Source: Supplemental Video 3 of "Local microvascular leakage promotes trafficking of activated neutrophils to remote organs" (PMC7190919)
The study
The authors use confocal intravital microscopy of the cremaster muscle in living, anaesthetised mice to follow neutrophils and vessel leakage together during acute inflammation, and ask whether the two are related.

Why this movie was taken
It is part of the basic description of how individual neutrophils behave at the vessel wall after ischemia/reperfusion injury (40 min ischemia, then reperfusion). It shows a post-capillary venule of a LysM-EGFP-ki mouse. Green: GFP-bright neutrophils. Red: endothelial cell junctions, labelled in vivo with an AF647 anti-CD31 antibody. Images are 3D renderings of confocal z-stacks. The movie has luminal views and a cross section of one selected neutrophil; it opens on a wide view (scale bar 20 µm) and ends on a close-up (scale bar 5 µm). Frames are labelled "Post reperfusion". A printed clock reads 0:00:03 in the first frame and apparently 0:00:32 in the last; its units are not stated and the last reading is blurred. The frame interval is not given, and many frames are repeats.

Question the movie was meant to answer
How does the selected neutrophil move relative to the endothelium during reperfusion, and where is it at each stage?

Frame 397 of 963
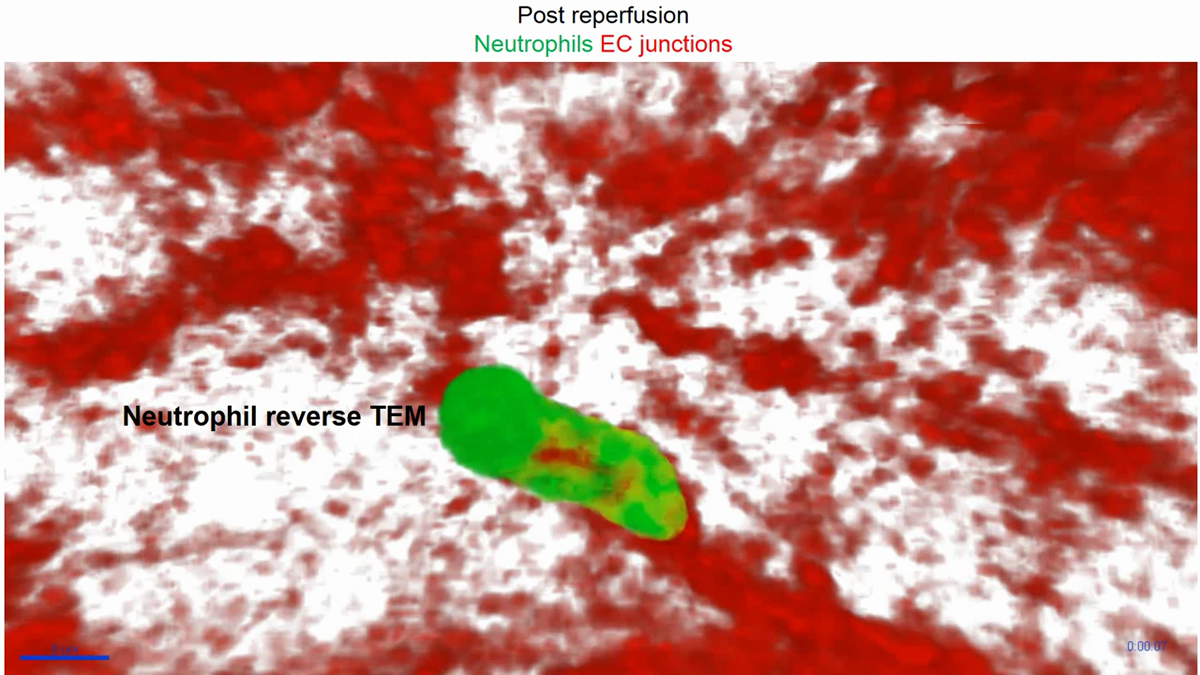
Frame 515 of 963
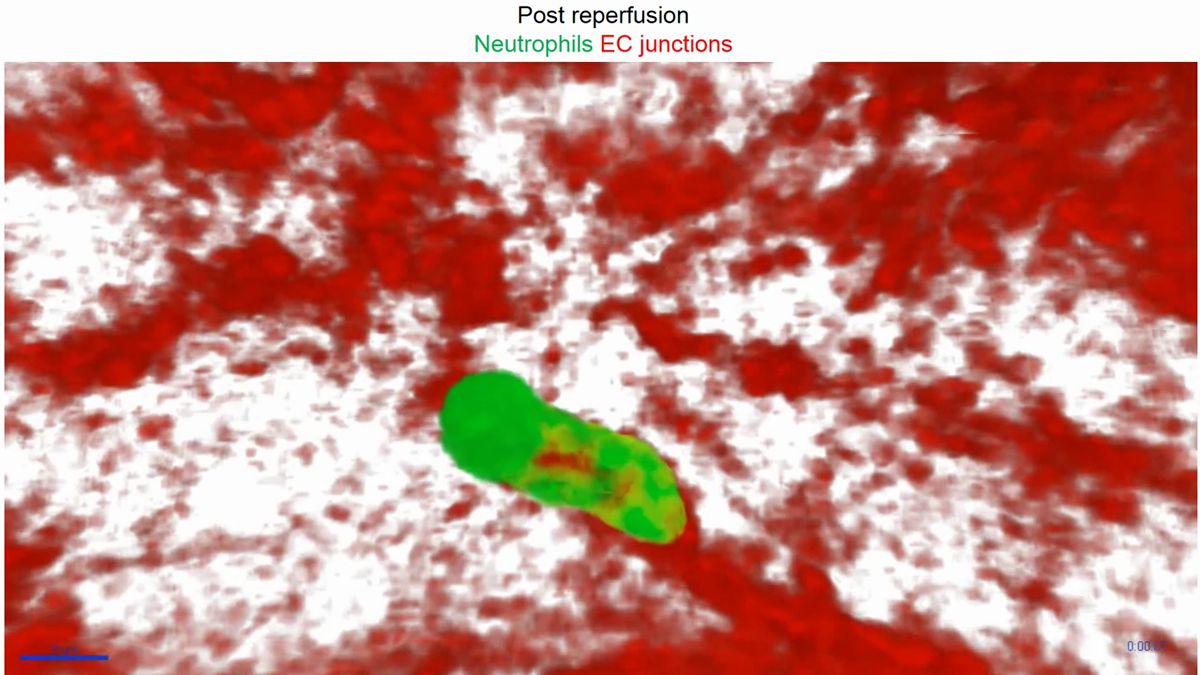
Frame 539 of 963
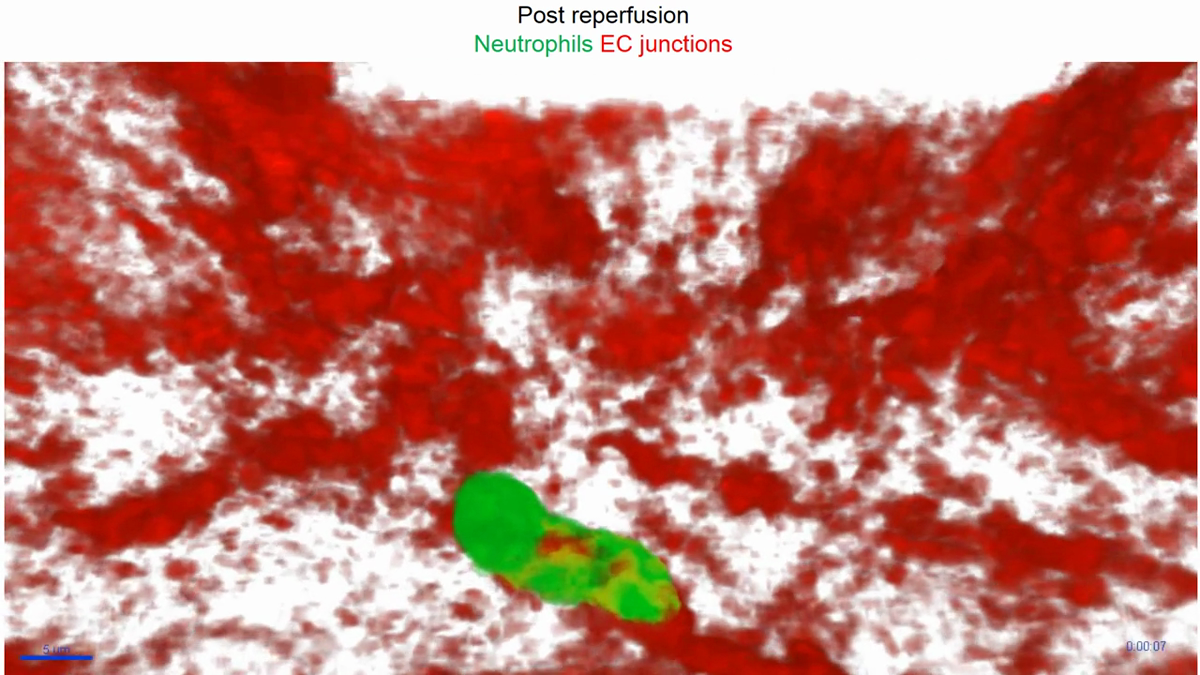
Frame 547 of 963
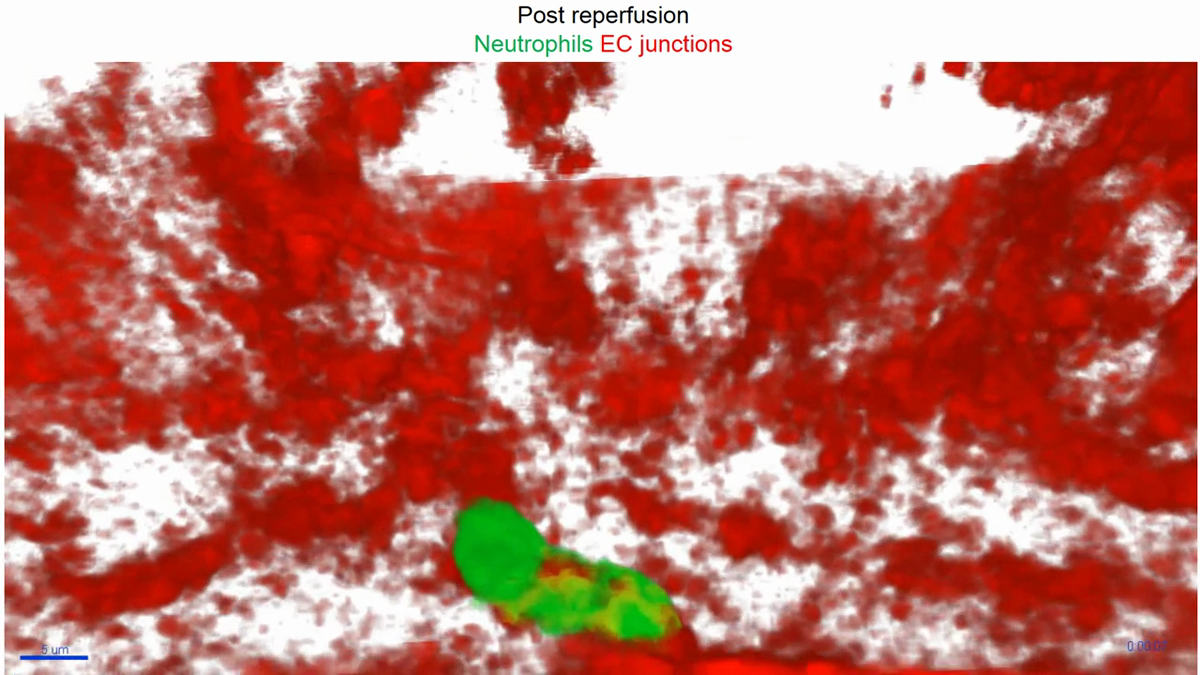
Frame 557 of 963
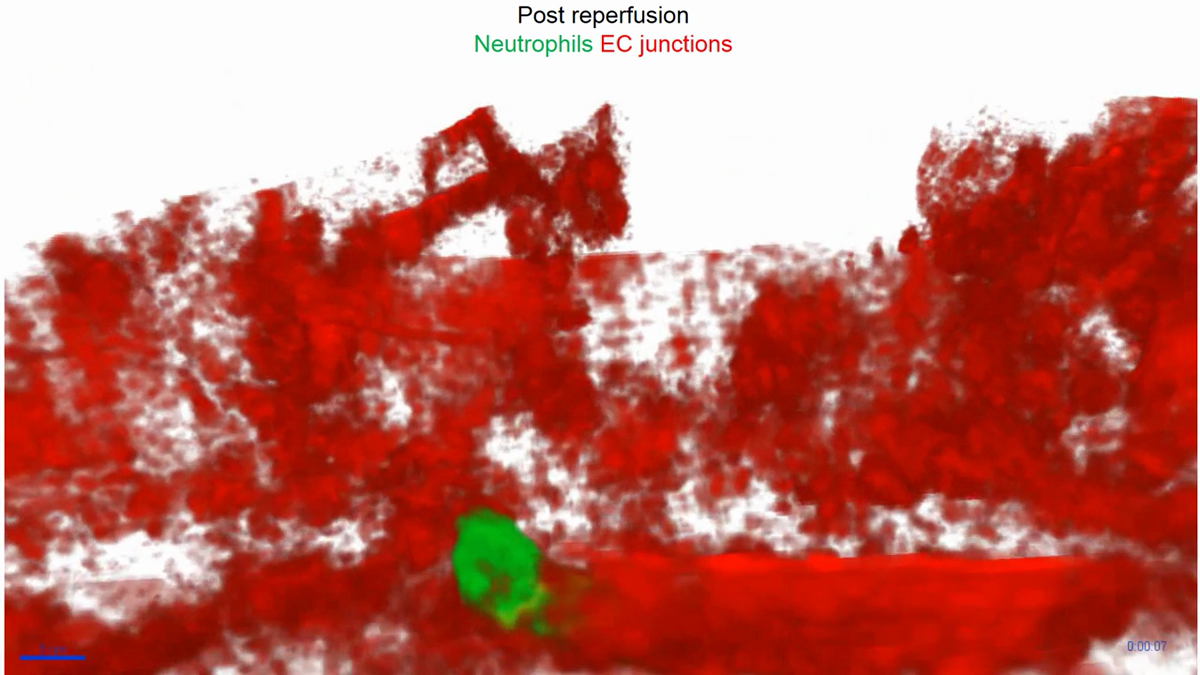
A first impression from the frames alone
The second sub-endothelial front retraces the path of the first and ends near the same point. Seen: at 0:00:07 a CD31-overlaid front extends from the bare rounded end along the border toward the side wall. It is withdrawn, the cell is compact at about 0:00:13-0:00:16 apart from small spurs, and at 0:00:17 a new tapered CD31-overlaid front takes almost the same direction and ends near the same stretch of border. Re-use covers the track and approximate end point as well as the entry site. Inference: the first passage may leave a loosened junction, a sub-endothelial pocket or a local cue, and a fixed obstacle such as a pericyte or basement membrane may stop both fronts. Simple anchoring of the cell at the pore could also explain it.

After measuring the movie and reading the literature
Neutrophil pokes twice along the same junction
In one filmed case, a white blood cell pushed under the vessel lining, pulled back for about four minutes, then briefly pushed in again at the same place and along the same cell border before leaving; why it did so was not tested.

What cannot be tested comes first: there is one cell, one second front and one stack showing it, with no pericyte, laminin or VE-cadherin label and no raw 3D data. The cause of the repeat is therefore open.

The event itself is real. The neutrophil extends under the endothelium for five stacks, is compact or nearly so for four, and extends again for one before crawling away. The printed clock reads 17-18, and the figure's time labels show these to be minutes.

I registered stacks on CD31 with the neutrophil masked. The second front leaves the neck to within 0.2-1.7 um of the first, points at 28 degrees against 20-28, and ends 1.0-2.8 um from the earlier tips. One stack seen from two camera angles differs by about 1.3 um; two of five first-front stacks reach measurably farther than the second. Equal depth is not shown. CD31 texture places the second front beside its neighbours in time, which argues against a re-used frame.

The most ordinary explanation is that the cell stayed held at its pore and re-extended along the border it sat on. A CD31-overlaid spur persists at the neck in 2 of 4 intervening stacks, and a CD31 border runs at 20-28 degrees there in 6 of 7 later stacks. A cell stretched to 15-17 um from one point would end near the same place without an obstacle. Against this, no spur is resolved in the other two stacks, spur axes vary, and the back of the cell shifts by up to 4.4 um. I put it at 0.6.

A trace left by the first passage is not excluded. CD31 gaps are seen while the cell is in the wall. The distal track then carries as much CD31 between fronts (0.51-0.63) as before (0.56-0.59), but mid-track CD31 is lower (0.30-0.47 against 0.54-0.73) and stays low later. Exposed area and camera differ before entry, so that drop is weak evidence.

None of three other movies inspected shows a second front on the same track. Video 4 shows retreat, Video 6 a fluctuating tail, and Video 2 an apparent change of direction.

Figure 1D skips minutes 12-23 of this cell and the legend describes one entry and one return; targeted searches of the text found no second attempt. The same group described aborted transmigration with a transient entry pore and reverse transmigration. What remains is one instance of a second attempt at the same site: a small variation on known behaviour.

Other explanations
1) Loosened junction or lasting sub-endothelial pocket (about 0.2). For: same site and track; CD31 gaps at the pore and near the tip while the cell is in place; mid-track CD31 is lower between fronts (0.43-0.47, and 0.30 at 793) than before entry (0.54-0.73), and stays low after departure (0.29-0.43). Against: distal-track CD31 is 0.51-0.63 when fully or mostly exposed between fronts, against 0.56-0.59 before and 0.46-0.57 after (0.43 at 751, still shrinking); background about 0.1. The mid-track comparison is weak: before entry only 23-70% of it was exposed and the camera differed. CD31 does not report VE-cadherin or nanoscale loosening; no such label is available.
2) Fixed obstacle stopping both fronts (about 0.12). For: tips within 1-3 um. Against: a stretched cell of 15-17 um held at one pore ends there anyway; first front reaches 2.8 um beyond in two stacks. No pericyte or laminin label, so not testable.
3) Local cue at the far end (about 0.06): nothing measured for or against.
4) Rendering or editing artefact (about 0.02): argued against by registration and texture order; isosurface masking limits shape detail.

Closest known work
Nearest opened: PMC6303217 (passages), same group, cremaster IVM: aborted TEM, in which a neutrophil protrudes through a junction, forms a transient CD31 entry pore, retracts and returns. Left as new: a second front by the same cell at the same site and track, once.
PMC4504024 (opened): rTEM after I-R; no re-entry in the passage found.
PMC8284598 (opened): rTEM includes partial TEM then retraction; no second attempt in the passages found.
PMC8437435 (opened): junctional membrane protrusions as preferred crossing sites; in the passages read, not repeated fronts of one cell.
PMC8167051, PMC9672103, PMC3448630 (search openings only): focal adhesions as obstacles, pericyte-guided hotspots, basement-membrane low-expression regions.
Woodfin 2011 ('hesitant' TEM): from memory, not found in the open search; a lead only, and it may already cover repeated attempts.

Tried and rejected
Duplicate or spliced frame: rejected. Camera drift faking the match: rejected by registration, residual about 1.3 um. Lasting CD31 gap: not found in the distal track, but mid-track CD31 was lower between fronts, so not excluded. Video 4: the sub-EC part shrinks overall with no second front seen (by eye). Video 2: small overlaid spur on one side at frame 431, then compact, then a forward front in another direction at 501 (by eye, not registered); counts against reuse as a rule. Video 6: cyan-overlap fraction falls 0.46 to 0.16, returns to 0.29, then 0.03; streptavidin colour confounds it. A chance level for re-use could not be computed from one event.

